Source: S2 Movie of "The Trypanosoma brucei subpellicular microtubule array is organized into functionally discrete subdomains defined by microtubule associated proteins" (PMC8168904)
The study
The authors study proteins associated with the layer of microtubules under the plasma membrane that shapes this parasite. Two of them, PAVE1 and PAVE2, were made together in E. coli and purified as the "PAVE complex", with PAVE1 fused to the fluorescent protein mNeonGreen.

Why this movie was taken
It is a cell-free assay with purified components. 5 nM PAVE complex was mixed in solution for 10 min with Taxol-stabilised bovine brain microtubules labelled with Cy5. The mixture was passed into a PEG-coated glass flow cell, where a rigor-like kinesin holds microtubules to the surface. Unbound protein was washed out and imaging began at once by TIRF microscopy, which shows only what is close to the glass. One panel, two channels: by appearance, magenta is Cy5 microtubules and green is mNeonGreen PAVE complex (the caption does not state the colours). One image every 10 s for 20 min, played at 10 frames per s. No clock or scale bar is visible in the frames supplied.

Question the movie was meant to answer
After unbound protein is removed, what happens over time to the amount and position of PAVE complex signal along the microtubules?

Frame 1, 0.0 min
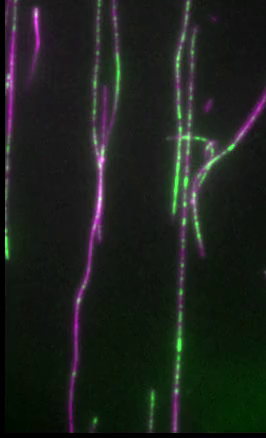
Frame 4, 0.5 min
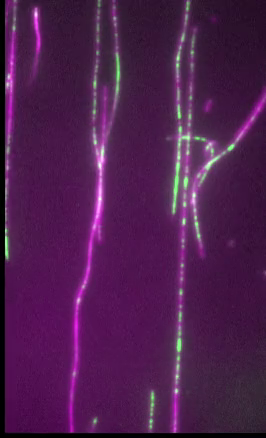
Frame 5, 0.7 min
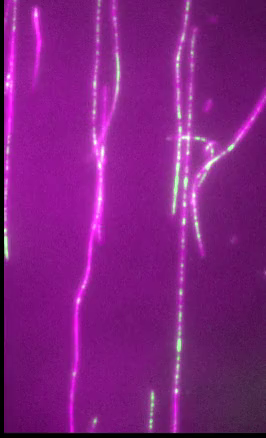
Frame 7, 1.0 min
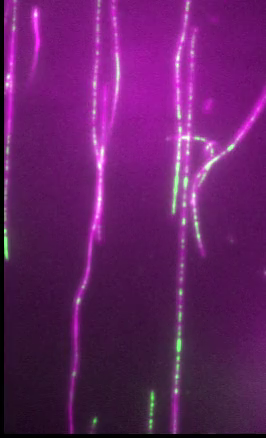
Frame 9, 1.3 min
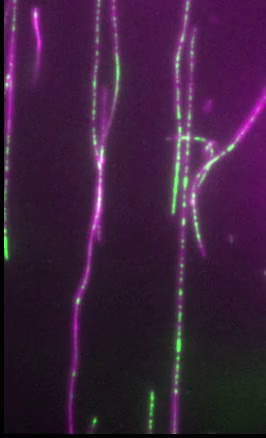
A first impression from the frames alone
PAVE-rich lattice tends to be Cy5-poor, and Cy5-bright lattice tends to be PAVE-poor, sometimes with a sharp switch along one filament. Frames: the long terminal patches and the short rod near the bottom show mNeonGreen with little Cy5 beneath. The sparsely decorated long microtubule, the upper right diagonal and the lower end of the dense microtubule are Cy5-bright and nearly bare. In an additive merge, rich PAVE on rich Cy5 should look white, so some of this difference is probably real. Known: Cy5 is often coupled to tubulin lysines, and Taxol microtubules can anneal end to end, giving segments of different label density. Inference: PAVE may read a lattice property that differs between segments, such as label density, protofilament number or defects, or dye may block its site. Cy5-bright stretches could also be bundles. This would explain patchiness and stable patch borders without strong cooperativity.

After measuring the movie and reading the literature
PAVE is sparse on some brighter microtubule stretches
On 3 of 10 traced filaments a parasite protein complex, PAVE, is sparser on a stretch where the microtubule dye is about 1.6 times brighter, but the two borders coincide closely on only one of them, beside a filament junction, and dye brightness does not predict PAVE elsewhere.

PAVE sits on Taxol microtubules in fixed patches. The first reader proposed that PAVE-rich lattice tends to be Cy5-poor, with sharp switches along single filaments, and that PAVE reads a lattice property or is blocked by dye.

The tests against this come first. Cy5 does not predict PAVE between filaments (n=10) or in pooled windows (rho -0.06, n=47). Within filaments the S2 anticorrelation is significant late but not early, and S1 shows none. Gaps between PAVE beads are not dye-bright: on the dense filament gaps measure 355, beads 319 and the bare end 515. Sharp PAVE borders in S1 (3.6- and 4.4-fold) come with only 5-14% Cy5 change. The left-edge example is two overlapping filaments, and its terminal patch is not Cy5-poor.

What remains is narrower. Three of ten traced filaments carry a long stretch about 1.6 times brighter in Cy5 and poorer in PAVE: the short upper-left filament after its tail lands, the bottom of the dense filament, and the right diagonal. The borders coincide within 1.4 px only on the diagonal, beside a junction with other PAVE-bearing filaments. They differ by 7-8 px on the short filament and 8-19 px on the dense one, where PAVE beads lie on lattice that is already bright. The dense filament's PAVE contrast also weakens by the end of the movie. A scan for Cy5 steps finds opposite PAVE change in 5 of 7 late S2 cases and 2 of 2 in S1; against shuffled profiles it passes in the middle and late frames (p 0.008, 0.036) but not early (p 0.26).

Simulated chroma loss and clipping explain at most 2%. Loss of Cy5 under PAVE is not general: in S1 patch/gap Cy5 falls in 1 of 9 filaments as PAVE builds up.

The best account, inferred and untested, is that these few filaments are composites or overlaps of a brighter, PAVE-poor polymer with a PAVE-receptive one. Separated borders favour partial overlap; the 1.6-fold step fits neither clean doubling nor a change of protofilament number. Room-temperature storage for up to two days permits annealing, which was not observed.

The source paper already reports persistent patches and proposes lattice recognition; Fig 6B shows similar magenta and white filaments, and Fig 6D includes the dense filament's bare end. Lattice-dependent patches are known for tau. Only the Cy5 comparison is added. Two-colour annealed or unlabelled microtubules would decide it.

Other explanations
1) Merge/video artefact: simulated 4:2:0 chroma, blur and clipping change Cy5 by 0-2% against about 60% measured. H.264 itself was not simulated. <5%.
2) PAVE/mNeonGreen lowering Cy5: as PAVE builds up in S1, patch/gap Cy5 stays or rises in 8 of 9 filaments (within 0.03) and falls in 1 (b2, 0.93 to 0.85). S1 has some PAVE at frame 1 and up to 10% near-saturated Cy5 pixels, so this is not a perfect test. On the dense MT beads are about 5-10% dimmer than gaps, against me but far below 1.6x. About 5%.
3) Height/focus: explains the short MT before landing. Lifting should not raise integrated Cy5; may contribute on the diagonal, whose Cy5 is wide (6.9 px).
4) Dye blocks the PAVE site: predicts fine-scale and between-filament anticorrelation; neither found. About 5%.
5) Protofilament number: 13 to 15 gives about 15% (arithmetic), far below 1.6x.
6) Chance: three strong cases, scan not significant early (p 0.26), significant mid and late (p 0.008, 0.036), with frames of the same filaments not independent.

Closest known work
PMC8168904 (opened): same data; already reports patches and proposes lattice recognition. Nearest known work. Left as new: only the Cy5 comparison (3 of 10 filaments).
PMC9589210 (opened, passages): static tau patches on Taxol but not GMPCPP microtubules; same kind of lattice-dependent patchiness, no dye comparison in the passages read.
PMC10505170 (opened, passages): made segmented-isotype Taxol microtubules behaving differently by segment; motor gliding, not patches.
PMC5576077 (opened, passages): Taxol GDP-microtubules stored at 25 C have less intact lattices; no PAVE or dye anticorrelation.
PMC8713758 (abstract only): stabilisers produce differing protofilament numbers within a microtubule.
Searches on dye blocking MAP binding and PAVE follow-ups gave no direct match.

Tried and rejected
General anticorrelation: not found between filaments or in pooled windows. Bead/gap Cy5: no dye-bright gaps. Coincident sharp borders: fail in 2 of 3 and in topR. Shuffled step scan: not significant early. Merge artefact: too small. Quenching in S1: not general. Left edge: overlap and opposite sign at the patch. Fig 6B and 6F viewed only; figure files were not under /data, so they could not be measured.

